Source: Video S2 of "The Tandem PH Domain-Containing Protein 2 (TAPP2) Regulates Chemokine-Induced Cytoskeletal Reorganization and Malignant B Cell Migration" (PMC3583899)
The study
The authors ask whether the adaptor protein TAPP2, which binds the PI3K product PI(3,4)P2, has a role in the migration of human malignant B cells towards the chemokine SDF-1 (CXCL12). They use lentiviral shRNA knockdown and several migration assays.

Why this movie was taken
It is the knockdown half of a pair; Video S1 shows control cells under the same conditions. NALM-6 human leukemia B cells expressing TAPP2-targeting shRNA sit in a fibronectin-coated, BSA-blocked microfluidic channel at 37°C, in a 100 nM SDF-1 gradient that is higher at the bottom of the frame. Single panel, greyscale time-lapse with no fluorescent marker shown. Overlaid tracks come from manual tracking: blue for cells scored as migrating toward higher SDF-1, red for away from it. Not every cell carries a track. The printed clock runs from 0 to 238 min over 120 frames, so about 2 min per frame (the caption says images were taken every 1 min for 4 h). Scale bar 100 µm.

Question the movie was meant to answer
How do TAPP2 knockdown cells move in a stable SDF-1 gradient, in terms of how many migrate, how fast and in which direction?

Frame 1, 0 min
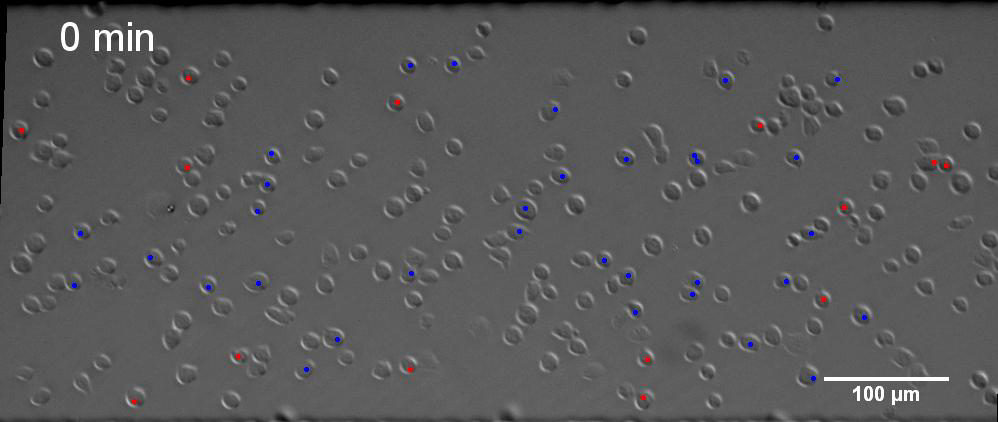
These are NALM-6 cells, human B-cell precursor leukemia cells, settled on fibronectin that their integrins can grip. In B-lineage cells generally, SDF-1 binds CXCR4, and Gi signalling activates PI3K. Its product PIP3 is partly converted by 5-phosphatases such as SHIP to PI(3,4)P2, which recruits TAPP2 to the membrane through its PH domain. TAPP2 also binds scaffold proteins linked to the cytoskeleton, so it could plausibly couple the lipid signal to adhesion, polarity or actin-driven crawling. Knocking it down tests which of these it supports: whether a cell moves at all, how fast it goes, or how well it reads the gradient.

At time zero most cells are rounded and smooth-edged, many singly and some in pairs or small clusters, with no consistent front-rear axis pointing toward the SDF-1 source. A minority are elongated or flattened, so some have probably begun to polarize or spread, though shape alone does not show that they are crawling. The cells are scattered across the channel rather than gathered on the high-SDF-1 side. Tracked cells, only a fraction of the population, carry just starting points. More are scored up-gradient than down, but those scores come from their later paths, so this frame itself shows no directed migration.

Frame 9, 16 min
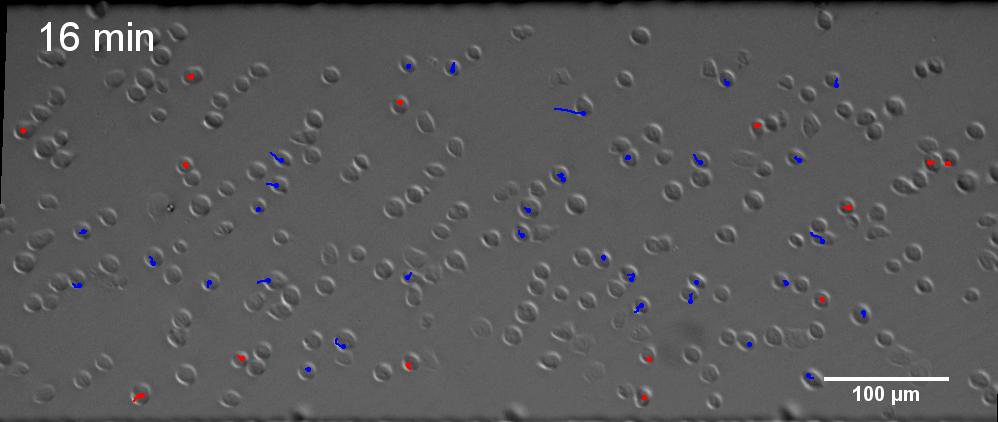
Over the first 16 minutes most TAPP2-knockdown cells barely leave their starting places. Nearly all tracks, in both scored groups, are shorter than a cell diameter, so they show jitter or slight repositioning more than sustained crawling. The motor machinery is not shut down, though. One tracked cell covers roughly 20 µm, mostly in the first 6 minutes, then nearly stalls. Some untracked cells stretch out and round up again, at least one travels a few tens of µm, and the crowded group on the low-SDF-1 side loosens. The tracked subset may therefore understate motility.

The longer paths run mainly across the gradient, with little net gain toward SDF-1. Probably these cells can form a front and contract a rear but do not hold that polarity long, or do not align it with CXCR4 signalling. Several shift the same way along the channel, so flow could contribute. In the control movie, tracked cells have also moved only about 4 µm (median) by this time, as here, so this early stillness cannot yet be blamed on TAPP2 loss.

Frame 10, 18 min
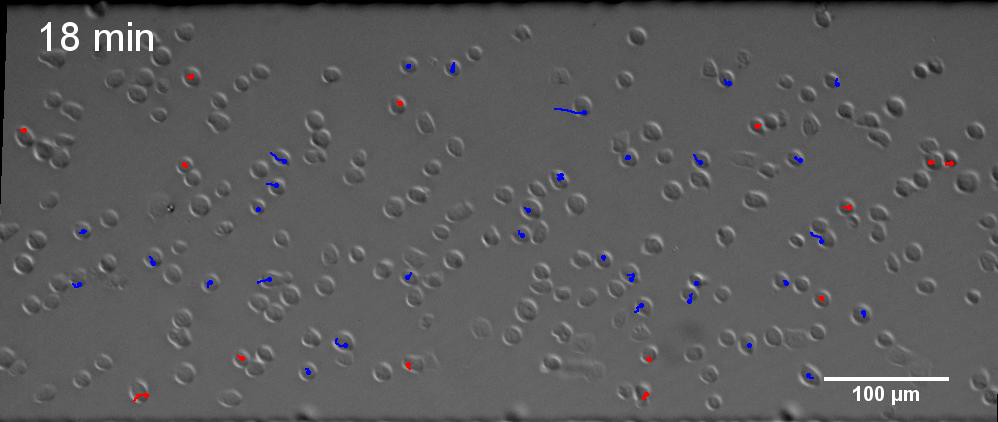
Over these two minutes the TAPP2-knockdown cells mostly change shape without travelling. Tracked cells in both scored groups gain almost no path, yet some cells remodel visibly. One tracked up-gradient cell stretches along the channel and pushes out a blunt, knob-like end, and a tracked down-gradient cell elongates toward a thin, flattened neighbour. Nearby untracked cells do the reverse: a teardrop-shaped cell rounds up, and a flattened cell in a small group becomes rounder and shifts only a few µm.

Cortical actin and contractility are therefore still active, and what seems to fail is turning a protrusion into displacement. Probably the new front either grips fibronectin too weakly or retracts before the rear releases. The extensions run mainly across the gradient, which supports the earlier idea of polarity poorly aligned with SDF-1. Two minutes is too short to tell a failed protrusion from the start of a step.

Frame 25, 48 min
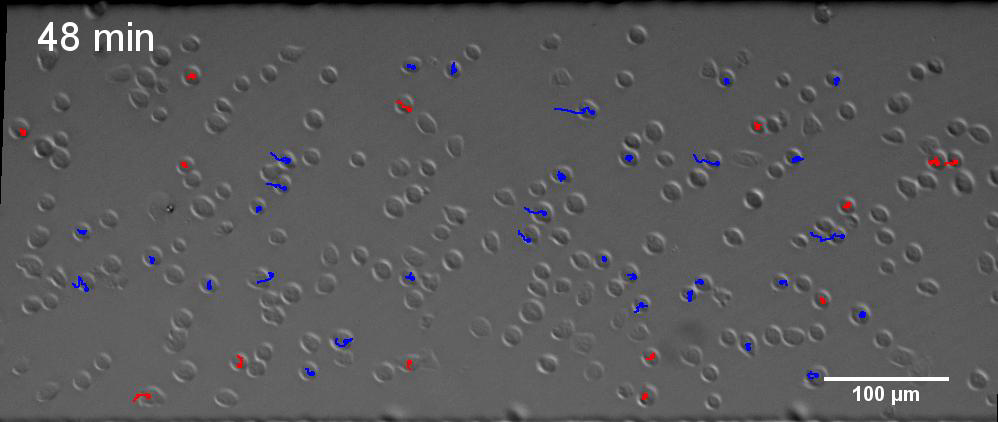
The TAPP2-knockdown population stays largely in place for another half hour, and most tracked cells, in both scored groups, still move less than a cell diameter. A few do travel: three cells scored up-gradient each gain about 12-16 µm, roughly 0.5 µm/min, but almost entirely along the channel. One near the end of the channel from which the travelling cells head away instead steps away from SDF-1 and then back, ending near its start, so its direction is not persistent. One cell scored down-gradient has so far drifted slightly toward the source, a reminder that the scores reflect later paths.

The longer tracks nearly all run the same way, perpendicular to the gradient. Independently misaligned polarity should scatter cells both ways, so my earlier reading of a steering fault is weakened. Flow dragging or biasing weakly attached cells is at least as likely, especially as some untracked cells appear smeared lengthwise, probably swept past during imaging. Others keep changing shape, so their actin machinery remains active while productive, SDF-1-directed crawling stays rare.

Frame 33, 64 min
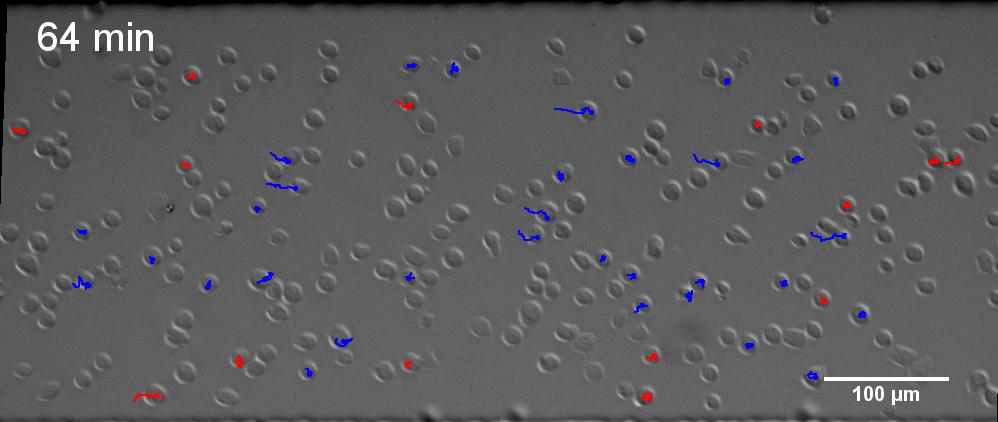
Over these 16 minutes the TAPP2-knockdown cells remain mostly anchored, and almost none gain ground toward SDF-1. The few that travel do so briefly: one scored down-gradient covers about 10 µm by 54 min and then stalls, while one scored up-gradient covers a similar distance, mostly between 58 and 62 min. Both shift the same way along the channel despite opposite scores.

Near one end of the channel, an untracked cell enters and travels about 20 µm in 4 minutes, then stops beside a pair and stays there. Another enters later from the same end, and brief streaks suggest that loose cells are being swept through. Flow carrying weakly attached cells until they catch on neighbours or fibronectin is now the likelier reading. My suggestion at 16 min that tracking understates motility is therefore weaker, since those long moves may have been passive.

Some elongated or teardrop-shaped cells round up in place, so cortical remodelling continues without productive crawling.

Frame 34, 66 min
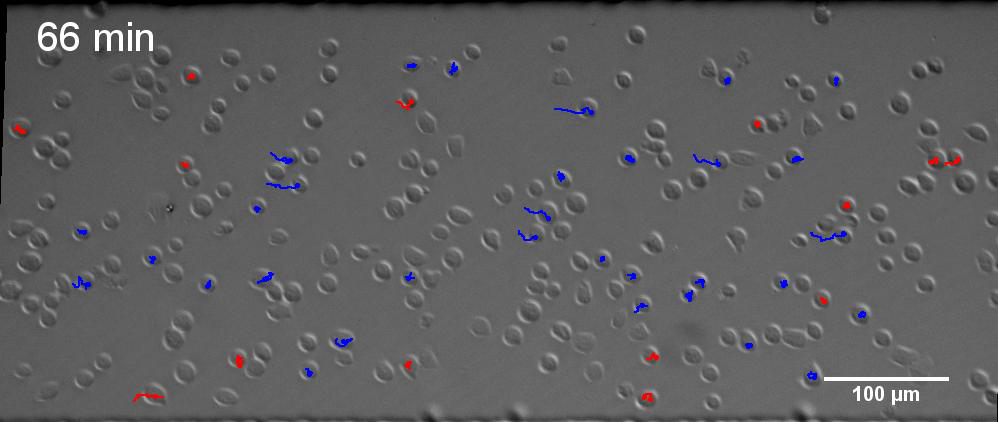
Tracked TAPP2-knockdown cells of both scored groups remain essentially in place over these two minutes, with path changes no larger than jitter, so none makes a clear step toward SDF-1. The clearest movement comes from untracked cells at the same end of the channel where cells entered earlier. One travels about 10 µm along the channel, elongates along its path and ends against a neighbour, while another comes in from the edge of view in the same direction.

The shared direction still fits flow carrying loosely attached cells. However, about 5 µm/min is also within the range of crawling lymphocytes, and elongation could mean either polarity or drag, so my lean toward passive transport remains unproven. Most neighbours do not move, probably because fibronectin holds them more firmly.

Elsewhere a pointed cell near the mover rounds up and others become narrower or pointed. Cortical remodelling therefore continues without displacement.

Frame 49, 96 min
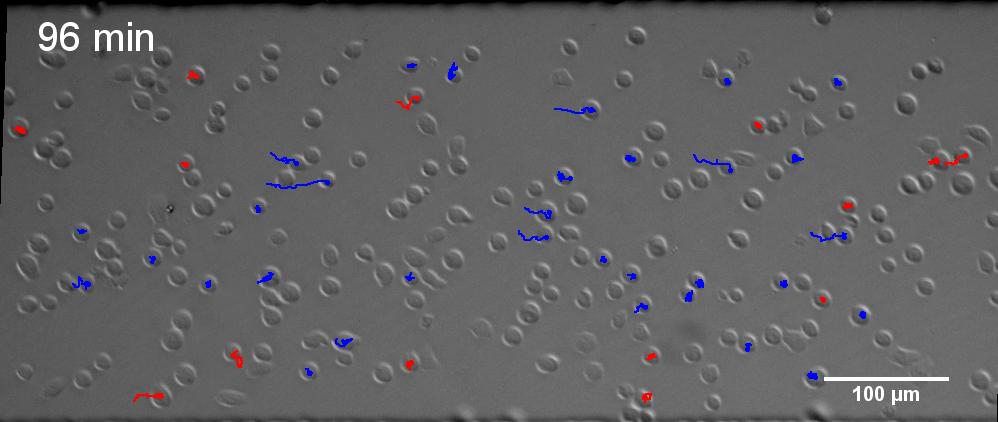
Most tracked TAPP2-knockdown cells stay anchored, but a few keep travelling in a way that looks more like crawling than being carried. One tracked cell scored up-gradient advances about 22 µm along the channel in 30 min, at a fairly steady 0.7-0.8 µm/min. It ends slightly farther from SDF-1, so sustained movement has not become chemotaxis.

Two untracked cells near the inflow end move faster and turn. One approaches a tracked cell, crosses to its low-SDF-1 side by 86 min and continues past. The other reaches debris, reshapes from a crescent to a teardrop, then moves roughly 20 µm toward SDF-1 between 80 and 92 min. These opposite turns, with continuing shape change, weaken my lean toward passive transport, although obstacles could also deflect drifting cells.

The shared direction along the channel still suggests that flow biases movement. Probably a minority retain productive actin and adhesion cycles, while most fail to sustain polarity or release from fibronectin.

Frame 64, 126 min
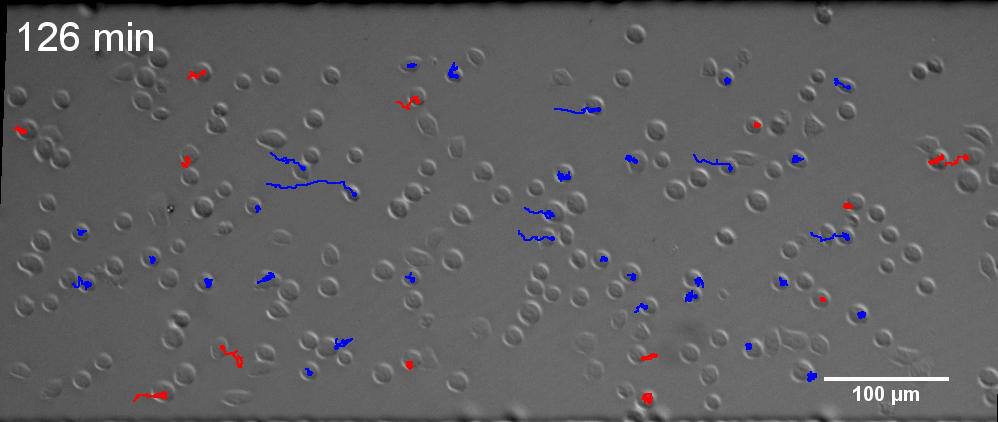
Directed movement remains rare in the TAPP2-knockdown population, but the longest-travelling tracked cell shows that turning toward SDF-1 is still possible. It advances about 14 µm along the channel by 112 min, nearly pauses, then turns and gains roughly 9 µm up-gradient by 126 min. A neighbour makes a smaller late turn the same way. The pause and turn suggest the cell re-forming its front, perhaps under CXCR4 guidance, though one turn could be chance. One cell scored down-gradient gains about 8 µm against the prevailing direction, which passive drift explains poorly, so some displacement is probably active crawling.

Adhesion is then tested abruptly. Between 120 and 122 min about fifteen untracked cells, mostly rounded and spread across the whole channel, leave their places at once, several times the usual loss per frame. Simultaneous departure points to a brief flow disturbance sweeping off weakly held cells rather than to each cell crawling away. Near the inflow end, one of the departed had travelled some 35 µm, stretched and lingered beside an anchored tracked cell. The tracked cells hold their places through the event, so fibronectin attachment persists without productive migration.

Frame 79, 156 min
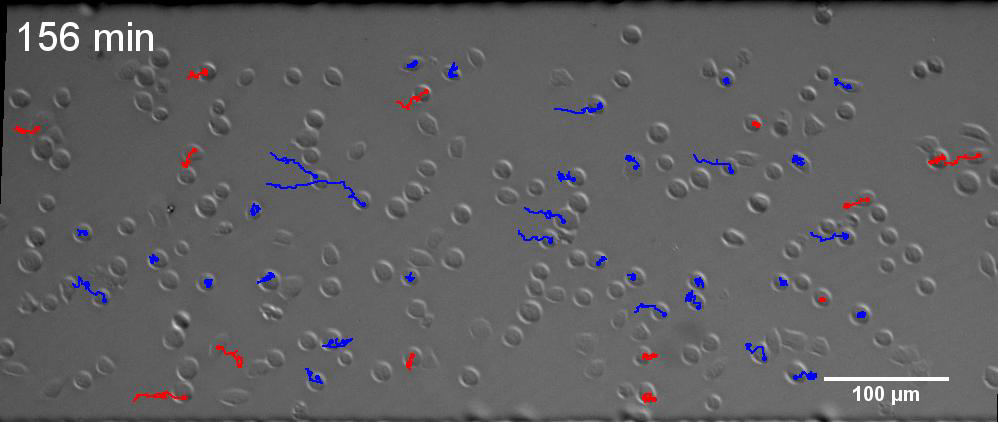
A small subset of the TAPP2-knockdown cells now gains real ground toward SDF-1, so the turn I allowed at 126 min might be chance looks less isolated. The longest-travelling cell continues diagonally up-gradient for about 11 µm, then stalls after 146 min, and its neighbour follows a similar course. Another, nearly stationary for two hours, sets off after about 136 min and covers roughly 20 µm, about 14 µm of it up-gradient. Probably its motility machinery was intact and only polarization or release from fibronectin was delayed.

Steering across the population remains weak: at least two cells scored down-gradient step 8-11 µm away from SDF-1, and one scored up-gradient moves about 12 µm against the prevailing along-channel drift. These opposed paths support active crawling, though flow may still bias it. Most tracked cells barely leave their places.

One untracked cell becomes lobed and ragged from about 146 min without advancing, perhaps through apoptotic blebbing, so some immobility could reflect declining health.

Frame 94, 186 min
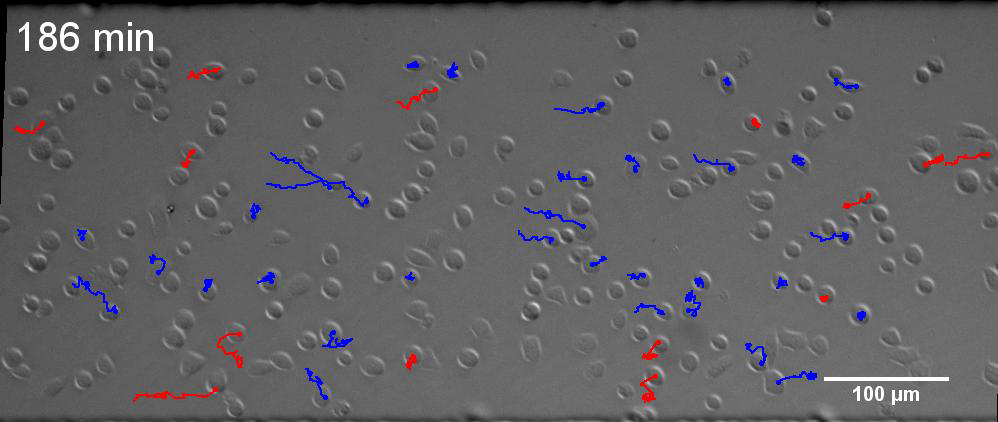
Several TAPP2-knockdown cells on the high-SDF-1 side now start crawling, but in conflicting directions, so motility is recovering locally without shared steering. Two down-gradient-scored neighbours leave long-held positions: one departs by 172 min, the other only after 180 min, each gaining roughly 12-16 µm away from SDF-1. Another turns back after 172 min and covers about 20 µm in an arc, and a fourth runs about 27 µm, mainly along the channel. Meanwhile an up-gradient-scored cell moves about 15 µm toward SDF-1, and one takes a quick step against the along-channel drift between 166 and 172 min. Such delayed starts and reversals favour active crawling over drift. Near the source CXCR4 may be close to saturation: Jurkat T cells migrate almost randomly above about 75 nM CXCL12 [PMC7231302], and control cells in this half also head away from SDF-1. The conflict here need not reflect TAPP2 loss.

The longest traveller remains stalled, and most tracked cells elsewhere stay anchored.

More untracked cells bleb, one from 170 min and another from about 174 min. The first lobed cell bubbled until about 170 min, then became a compact, sharp-edged body that scarcely changes shape. Blebbing followed by condensation strengthens the apoptosis reading, though no death marker is present.

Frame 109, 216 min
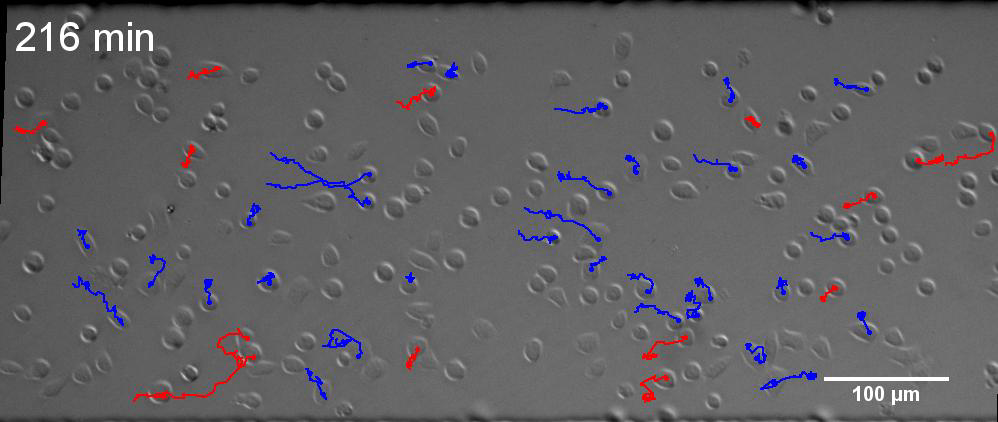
More TAPP2-knockdown cells now make short steps toward SDF-1 than in any earlier interval, so a delayed directional response is recovering in part of the population. At least eight up-gradient-scored cells gain roughly 8-15 µm up-gradient, including several that had barely moved for three hours. Two close neighbours turn toward the source between 192 and 206 min, then nearly stop. A flattened cell also keeps advancing diagonally. Probably residual TAPP2 or other PI3K effectors still support front formation, but slowly and without persistence.

Steering remains divided. One down-gradient-scored cell turns after 192 min and runs about 25 µm away from SDF-1 as well as 30 µm along the channel, and has now travelled farther than any other tracked cell. Another covers about 20 µm mostly along the channel. The neighbour of the earlier, now stalled leader runs about 30 µm along the channel, ending slightly farther from the source. Such opposed paths rule out shared drift as the only cause. My 186 min statement that steering was unshared was too strong, although sorting tracks by outcome exaggerates the up-gradient trend.

More untracked cells bleb without advancing, and one that had blebbed by 186 min is now compact and nearly unchanging, so cell death probably removes some of the population from migration.

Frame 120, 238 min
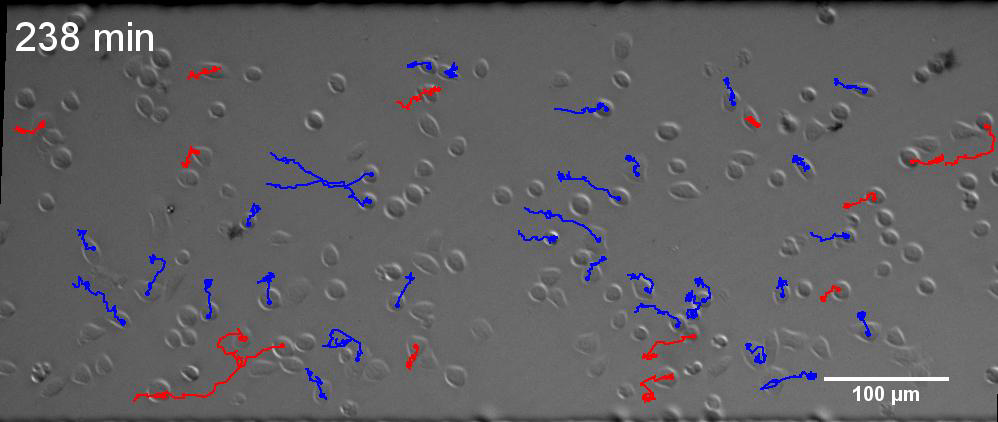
A few TAPP2-knockdown cells make late, abrupt runs toward SDF-1, so what limits them is probably starting and sustaining movement more than crawling itself. One up-gradient-scored cell, nearly still for most of the movie, gains about 20 µm toward the source after 216 min in uneven steps, though a close untracked neighbour makes its identity less certain. Another holds its place until at least 230 min, then covers roughly 15 µm by the end. A third advances more gradually. My 216 min description of residual front formation as slow therefore fits the waiting better than the runs, which could reflect sudden release from fibronectin.

The farthest-travelled cell, scored down-gradient, keeps crawling at about 1 µm/min, mainly along the channel and slightly away from SDF-1. Most other tracked cells scarcely move.

About ten untracked cells vanish together between 220 and 222 min, among them one that had blebbed and condensed, so a brief disturbance probably swept off dying or weakly held cells. Others still bleb, and cell death may add to immobility. This endpoint shows rare, intermittent migration with some up-gradient steering. Up-gradient-scored cells have gained a median of about 11 µm toward SDF-1, against about 46 µm in the control movie, so a migration defect with TAPP2 knockdown is likely.

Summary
NALM-6 cells crawl by linking CXCR4 and PI3K signalling to front formation, adhesion and rear release. TAPP2, as a PI(3,4)P2-binding adaptor, could connect these steps. With TAPP2 knocked down, most tracked cells stay within about a cell diameter of their starting places through 96 min, although many change shape, so cortical remodelling continues. The early longer paths run mostly one way along the channel, suggesting that flow biases movement. From about 126 min, turns, delayed starts and opposed paths show that a minority crawl actively. Between 186 and 238 min, more cells step toward SDF-1, often after hours of holding still, but others run away from it. The largest displacement belongs to a down-gradient-scored cell, about 125 µm, mostly along the channel. The motor machinery is therefore present; starting, sustaining and steering movement appear limiting. About fifteen untracked cells leave at once at 120-122 min and about ten at 220-222 min, probably swept off, and several bleb and condense as if dying, so adhesion and health may also contribute.

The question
The pair of movies answers most of it. Here roughly 46 of perhaps 170-190 cells are tracked, about 32 scored up-gradient and 14 down. Up-gradient cells end a median of about 20 µm from their starts, with about 11 µm gained toward SDF-1 and at best 30 µm. In the control, 63 up-gradient and 21 down-gradient tracks are drawn, and the up-gradient cells end about 59 µm away with about 46 µm gained. Sampled every 10 min, paths average about 0.25 µm/min here and nearly 0.6 µm/min in control. By 96 min about a quarter of up-gradient-scored cells have moved over 14 µm, against about three quarters in control. Counting all cells, not just tracked ones, roughly 5-8% here and 11-20% in control shift more than 10 µm in 16 min, so track selection alone does not explain the gap. Knockdown cells thus move less often, more slowly and with weaker direction. Limits remain: one movie of each, no visible gradient, an unknown selection rule, control cells already more spread at the start, and control up-gradient tracks beginning farther from the source.

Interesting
1. Several knockdown cells wait two to nearly four hours, then move abruptly, whereas most tracked control cells are under way by about 96 min. Loss of TAPP2 might slow polarization or release from fibronectin, but late gradient or culture changes could do the same. The delay is clear; its cause is uncertain. Image a gradient dye, F-actin and adhesion sites in control, knockdown and rescued cells.

2. Cells share an along-channel bias, especially in the first two hours, and control cells show it too, so it probably belongs to the device rather than to TAPP2 loss. It could be drag on weak adhesions or active flow sensing. I am confident of the bias, not the mechanism. Reverse or stop the flow, include beads, and vary fibronectin and integrin blockade.

3. In control, all down-gradient tracks start in the half nearer SDF-1, and cells gather toward mid-channel from both sides. Receptor saturation could explain this; Jurkat cells lose direction above about 75 nM CXCL12 [PMC7231302]. Knockdown cells moving away in that half may therefore be behaving normally. Other knockdown cells scored down-gradient start in the low-SDF-1 half, where control has none, but mostly move only short distances. Confidence is moderate, given selected tracks. Track every cell by position, compare uniform SDF-1 with several gradients, and measure CXCR4 internalization.

